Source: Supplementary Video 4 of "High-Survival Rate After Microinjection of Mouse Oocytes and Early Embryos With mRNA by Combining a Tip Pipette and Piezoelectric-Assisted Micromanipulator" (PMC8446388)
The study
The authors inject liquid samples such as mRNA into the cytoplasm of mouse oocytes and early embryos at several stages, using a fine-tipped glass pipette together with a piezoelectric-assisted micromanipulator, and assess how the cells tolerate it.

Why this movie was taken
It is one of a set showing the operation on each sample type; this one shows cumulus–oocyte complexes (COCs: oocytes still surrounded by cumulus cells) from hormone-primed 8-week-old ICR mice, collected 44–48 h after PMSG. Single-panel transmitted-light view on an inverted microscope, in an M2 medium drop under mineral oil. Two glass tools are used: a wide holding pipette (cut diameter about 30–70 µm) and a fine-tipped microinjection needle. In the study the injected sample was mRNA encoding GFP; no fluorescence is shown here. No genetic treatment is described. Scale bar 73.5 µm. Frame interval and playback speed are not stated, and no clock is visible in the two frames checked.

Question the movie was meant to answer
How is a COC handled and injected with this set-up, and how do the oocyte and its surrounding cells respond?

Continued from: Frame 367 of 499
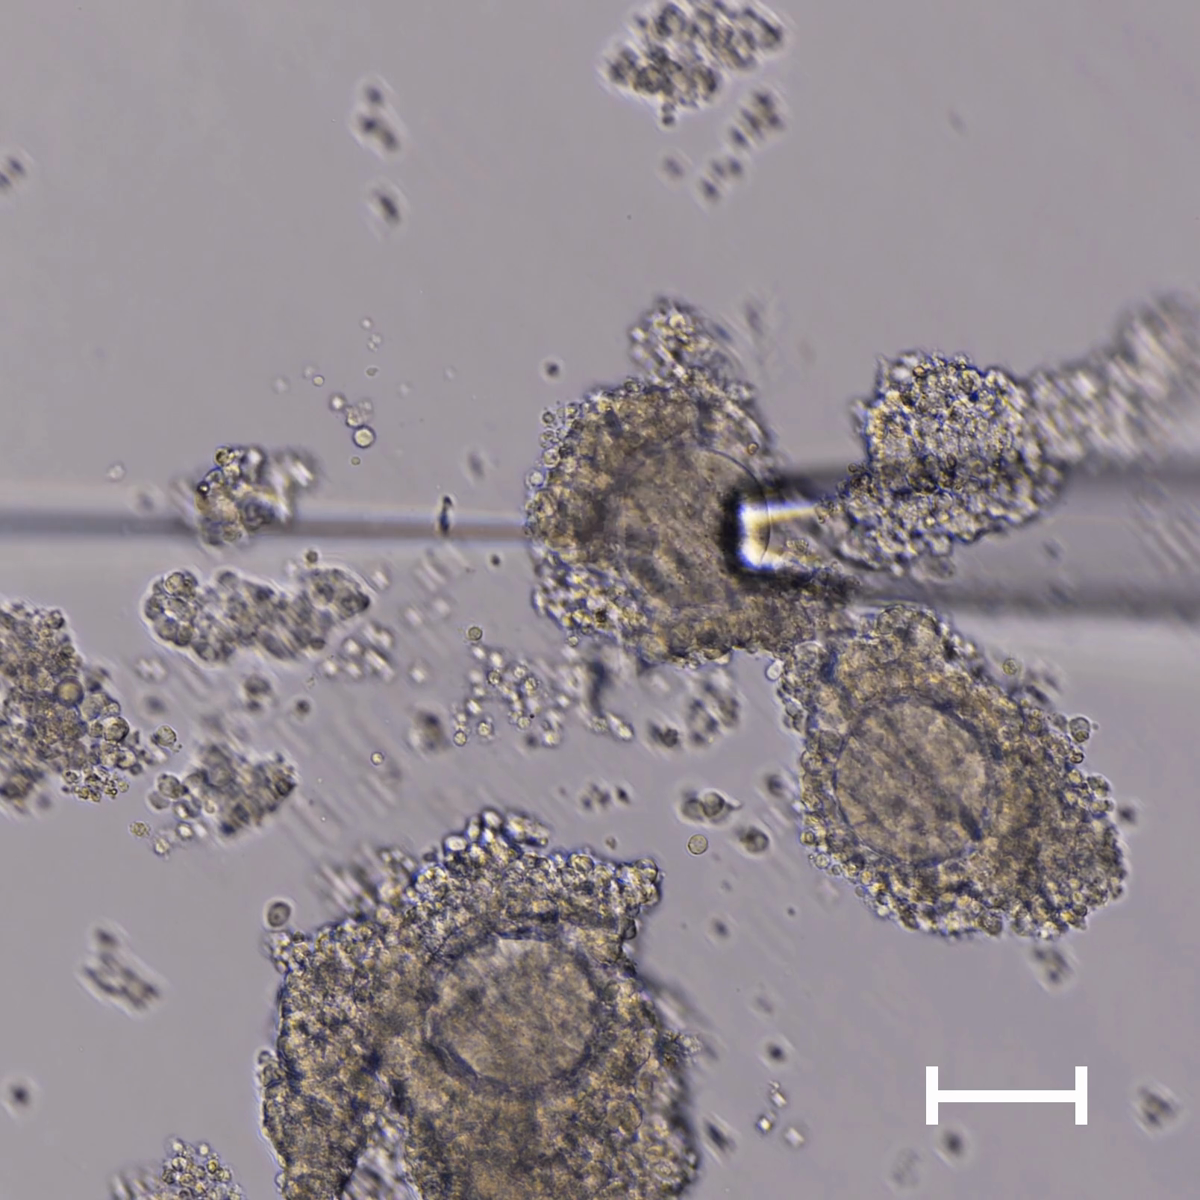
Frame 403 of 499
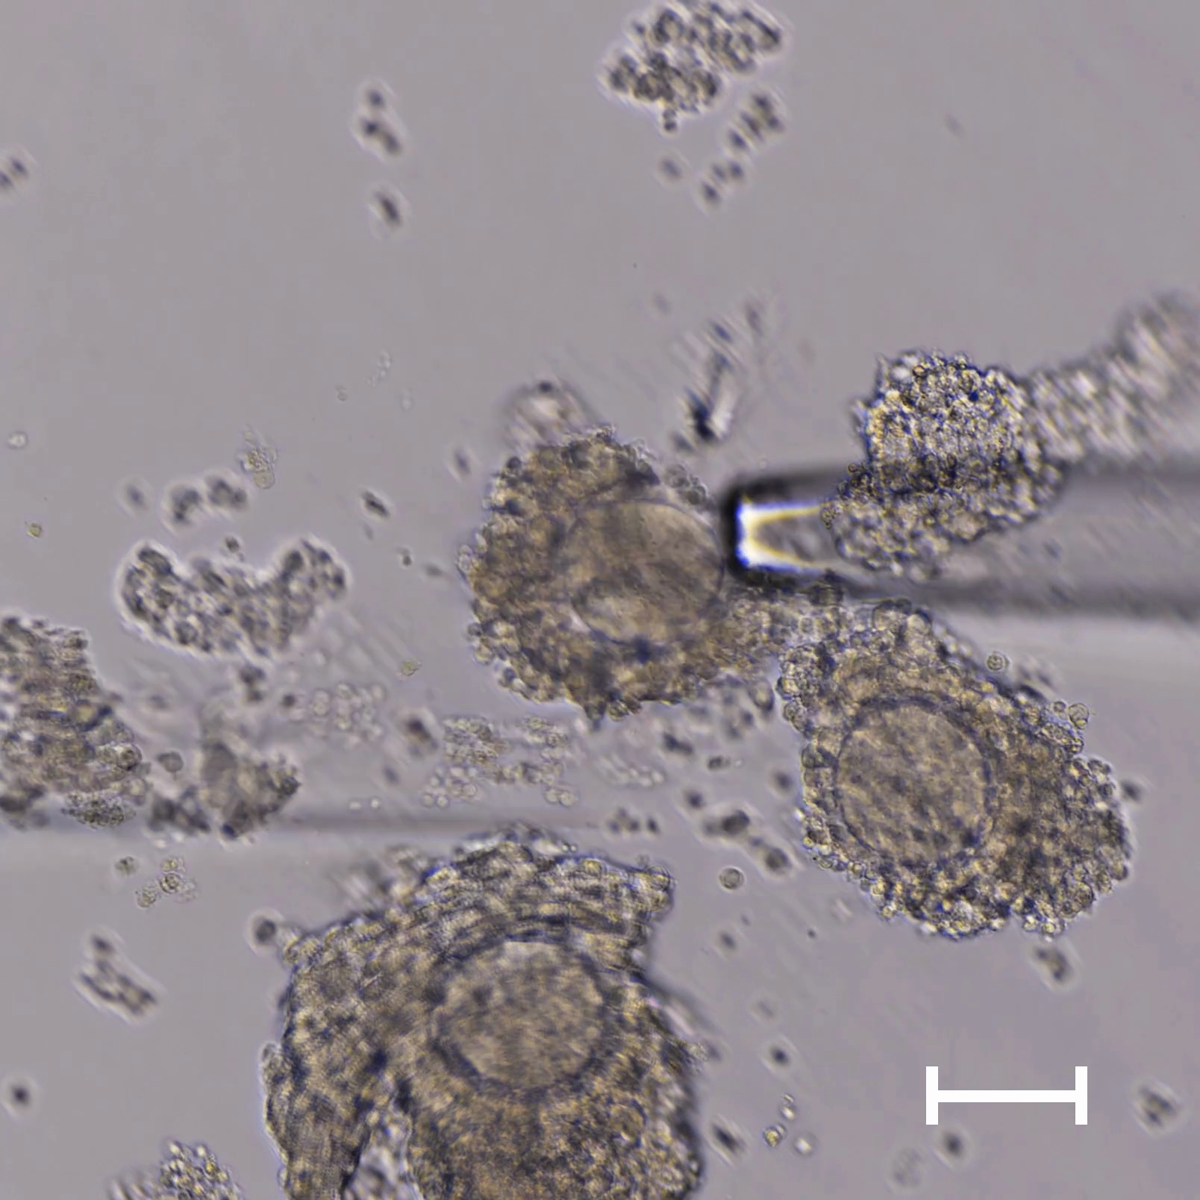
The needle loads the held complex again, so the earlier recoil was only a pause between pushes. Over a slow advance, the coat's outer surface moves about 30 µm toward the mouth and the oocyte's far edge about 35 µm farther across the pipette. The oocyte narrows only slightly, to about 64 µm, so it again slides mostly as a unit past a pipette that does not brace it. The shaft continues as a thin line across the oocyte's near margin, but no clear rounding occurs while it stays there; coat and oocyte recoil only as the shaft withdraws. This second attempt therefore probably failed, or at least shows no sign of puncture or delivery.

The needle then moves quickly to one side and back across, while the complex leaves the mouth, turning so its upper tuft swings away from the pipette. Suction had probably eased. A cumulus neck still joins it to the resting neighbour, which barely moves, suggesting a compliant link. The oocyte keeps a continuous, uncollapsed outline. A pale oval in its lower part could be a fold or overlapping cumulus, so I would not call it damage.

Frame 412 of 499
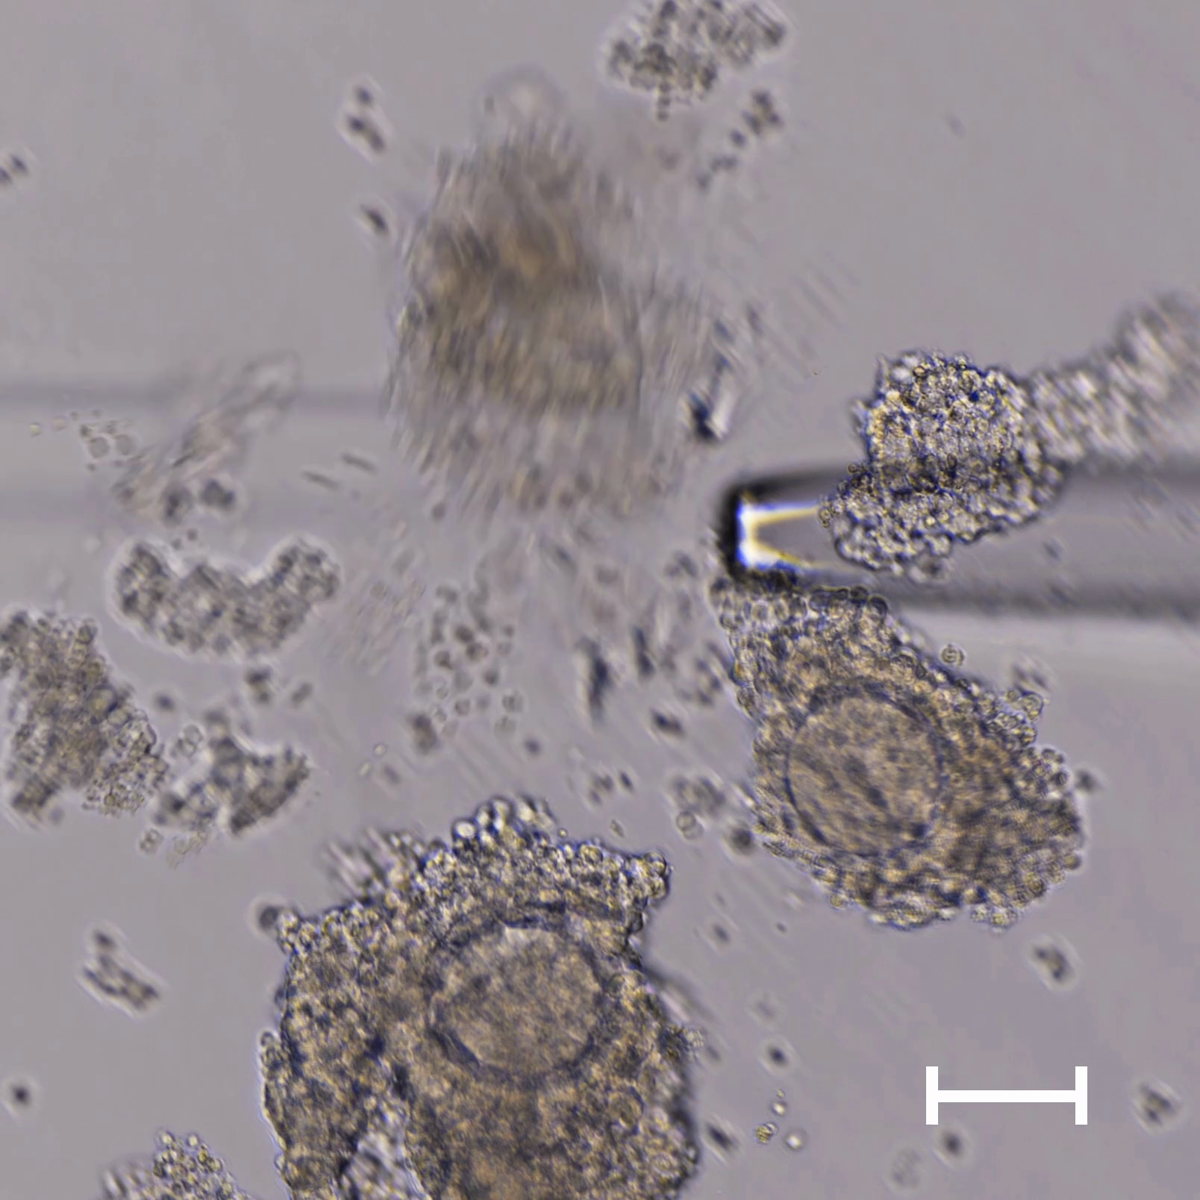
The complex that was just handled is released completely and pushed about by the needle, with no sign of another injection. It first moves quickly about 175 µm from its place beside the pipette mouth and rests there. The cumulus neck to its resting neighbour has parted. That neighbour shifts about 20 µm toward the mouth and keeps a tapered cumulus tip there, so the neck or local flow probably tugged it before the weak link gave way.

While the complex rests, its oocyte is round and evenly granular, with a continuous outline. The pale oval noted earlier is not evident in this view, which favours a fold or overlapping cumulus over damage. What appears to be the same complex then returns near the mouth without docking, and pale streaks reappear over its oocyte, which fits an effect of orientation.

Finally the shaft moves across and carries it away again. Motion blur hides the oocyte, but the coat stays together. Suction is probably low, because the mouth stays empty.

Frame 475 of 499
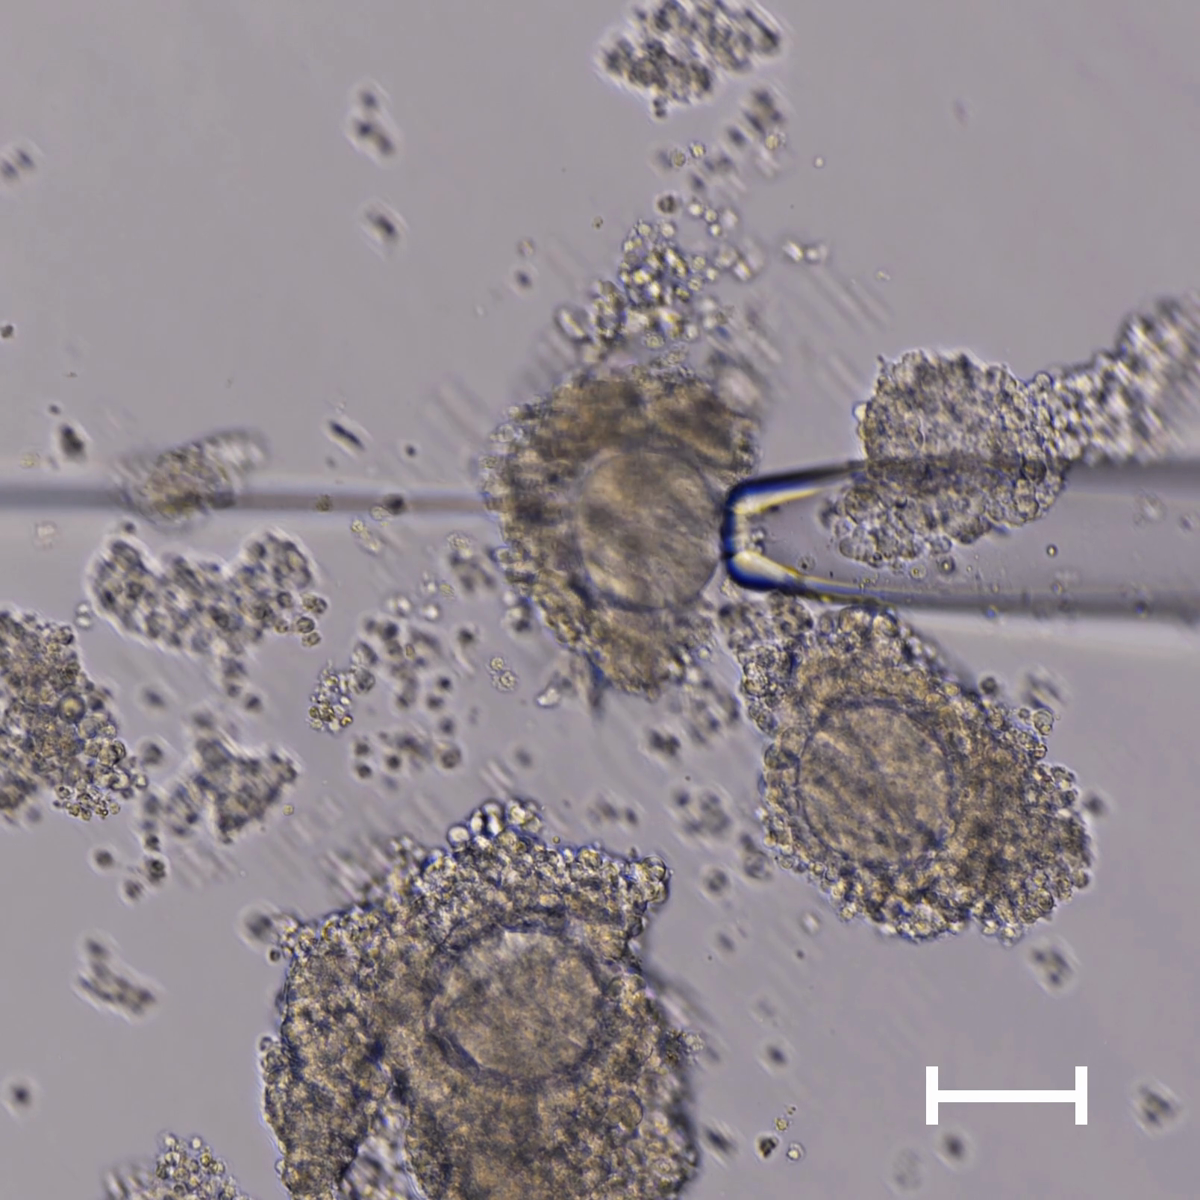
The complex swept away earlier is probably the one that returns, rests and docks again, so its release was likely a step in reorientation. Its round oocyte now meets the mouth almost directly, backed by roughly 40 µm of cumulus toward the needle.

This is probably another injection, with the clearest indentation so far. As the shaft enters the coat, the oocyte's width drops from about 70 to 60 µm and its needle-facing side folds into a notch, as expected when a point load strains zona and cortex held against suction. The dent persists through a slow further advance, then fills while the shaft is almost still; the coat's outer surface recoils too. Puncture relieving tension fits well, but relaxation or slight tip withdrawal could do this.

The shaft then withdraws, and the oocyte is nearly its original width, with no visible leak or collapse. Delivery and resealing remain unproven. The coat stays cohesive, with loose cells trailing above it.

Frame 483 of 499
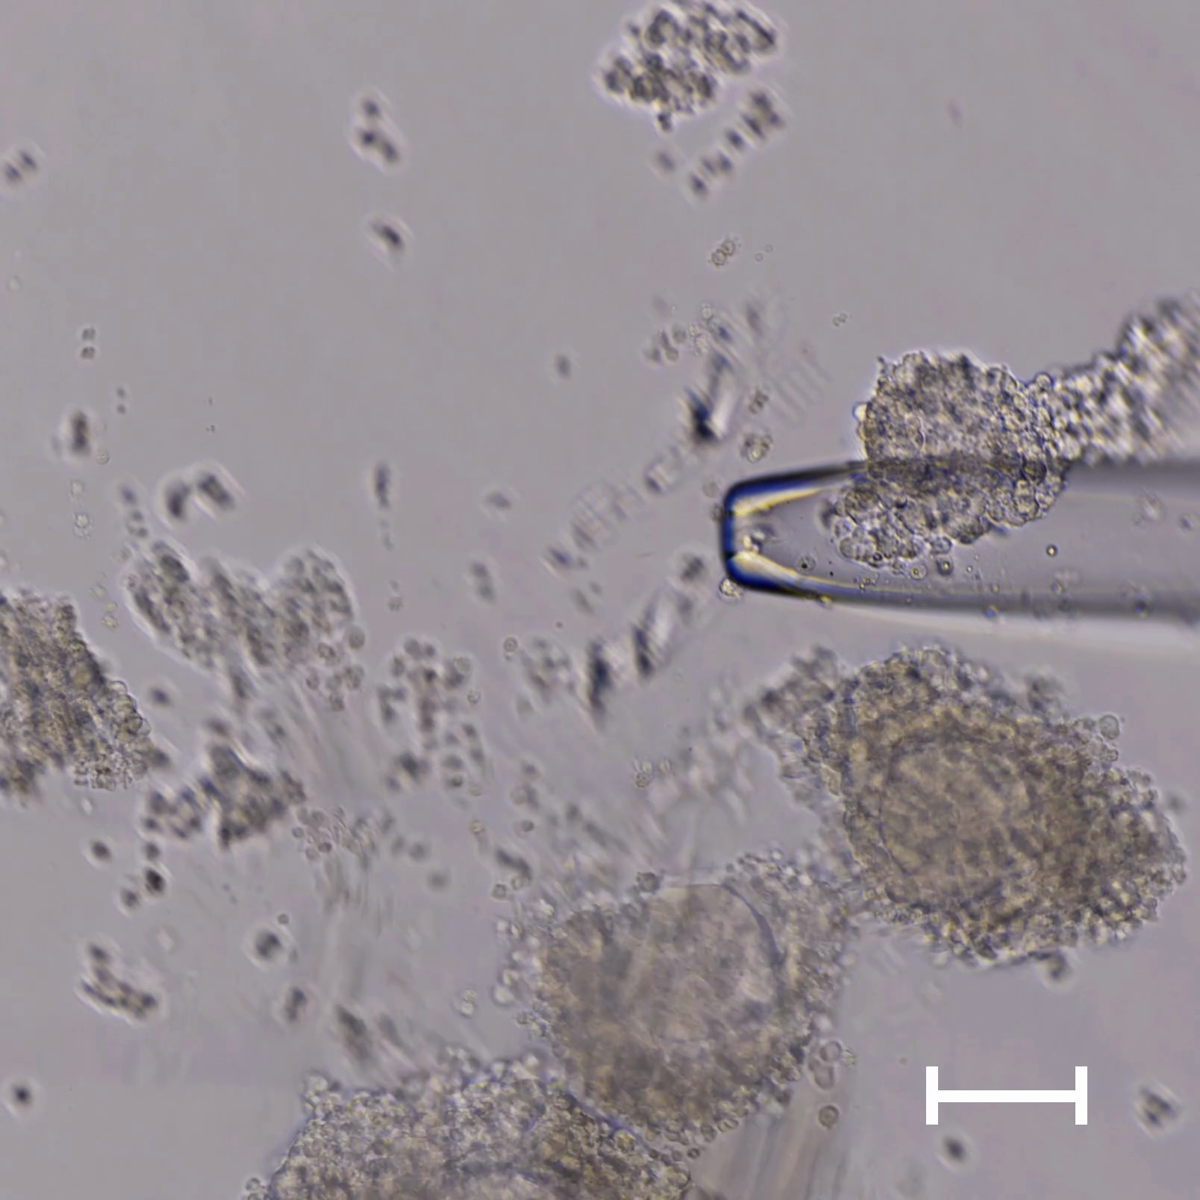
The injected complex is cleared from the pipette, probably to make room for the next one. It rests at first, still holding its round oocyte at the mouth, while the needle lifts away to the side. The shaft then comes down across the coat and sweeps the whole complex about 220 µm, with suction probably eased because the mouth is left empty. Some loose outer cells stay along its old position, some probably stuck to the dish, so the sweep takes the cohesive core and leaves the weakly bound cells.

The moving complex pushes the split-coat complex aside by roughly 90 µm, and the neighbour beside the pipette shifts about 40 µm, both remaining intact. The neighbour's shift could come from contact between coats, from flow, or from both.

The treated oocyte keeps a smooth, rounded edge where its coat is thin, with no evident collapse. A pale crescent inside that edge could be perivitelline space or a defocus effect, so resealing still cannot be judged.

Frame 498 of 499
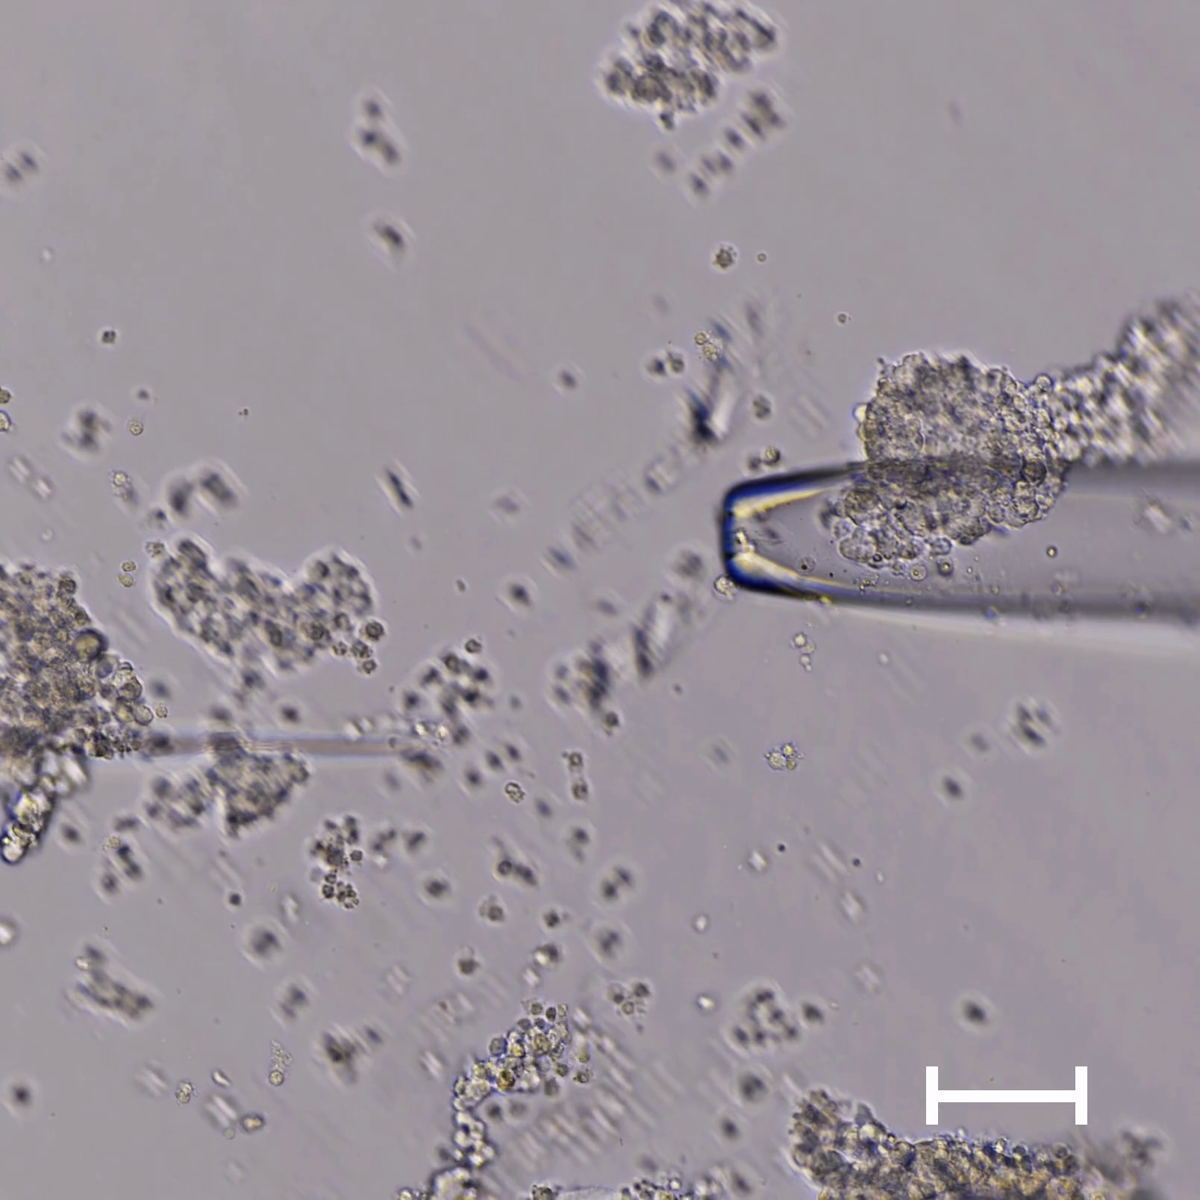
The operator clears the injected group from the work area, and every complex travels as tissue rather than falling apart. The treated and split-coat complexes leave the field first. The neighbour beneath the pipette turns slightly, showing a round oocyte inside a distinct zona, then moves quickly about 200 µm to the field's edge. It is probably the mass still partly visible there, since it carries a similar tuft. A nearby chain of cumulus cells was probably drawn out of a passing coat. Everything then stays still, with the pipette mouth empty and the needle tip bare, so no injection is under way.

Scattered single cells and small clusters remain, some probably stuck to the dish. They show the main visible cost of handling: weakly attached outer cumulus is shed while the coat's core holds. The oocytes deformed and recovered without evident collapse, but delivery, gap-junction function and later survival cannot be judged from this movie.

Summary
Each complex pairs one zona-enclosed oocyte with a compact cumulus coat. In other work, gap junctions on projections through the zona couple the two (PMC6362238). No clock is shown, so times are frame numbers.

Complexes are brought one by one to the holding pipette, pressed with the needle and swept aside. Probable injections fall in the intervals ending at 59, 133, 185, 282 and 475. In each the oocyte narrows or dents under the needle, then rounds up at least partly while the shaft is still in place, probably through puncture, elastic recoil or relaxation. The fifth complex is first pushed at about 327–391 without such a rebound: its oocyte mostly slides across the pipette mouth and returns when the needle withdraws (367, 403), so that attempt probably failed before the complex was reoriented. Oocytes seen clearly afterwards stay uncollapsed, while coats stretch into lobes and shed outer cells. By frame 498 the complexes have been cleared, leaving scattered cumulus cells.

The large clump overlapping the pipette spans its wall and barely moves from frame 1 to 498. It probably lies outside, stuck to the dish, so it is not evidence for inward flow.

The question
The movie answers partly. Handling is clear: suction holds a complex, a brief release can reorient it (235, 346), the needle enters directly through the coat without prior cumulus removal, and the shaft then sweeps the complex aside (70, 133, 483). The oocyte's immediate mechanical response is fairly clear: indentation, then recovery without visible leak or collapse (59, 133, 282, 475). Cumulus coats remain cohesive but lose outer cells (133, 498). Penetration is inferred: the coat mostly hides the tip, but in the study's denuded immature oocytes the same dent-then-rounding accompanies visible entry of the tip. mRNA delivery and resealing are not shown, and no fluorescence is imaged. Survival, cumulus–oocyte coupling and later maturation cannot be judged.

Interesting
1. Adhesion appears graded: coat cores hold together, while outer cells and links between complexes part easily (20, 186, 412, 498). I am fairly confident of the pattern, but not its cause. Junction strength, matrix or earlier damage could explain it. Pulling tests with cadherin blocking or hyaluronidase would separate these.

2. The oocyte begins to round up before the shaft withdraws (59, 133, 185, 282, 475). This could mark puncture or viscoelastic relaxation; my confidence in puncture is moderate to good, because an unbraced oocyte under a sustained push showed no such rounding (403). Synchronising piezo pulses with a membrane dye or co-injected dextran, and comparing pushes without pulses, would decide.

3. Treated coats stretch into lobes or split (133, 282; the complex treated by 282 still has a split coat at 367). I am confident of the distortion, but whether it breaks transzonal projections is a guess. If it did, cGMP supply could fall and meiosis resume early. Dye transfer, actin staining of projections and timing of germinal vesicle breakdown, against held but uninjected complexes, would test this.

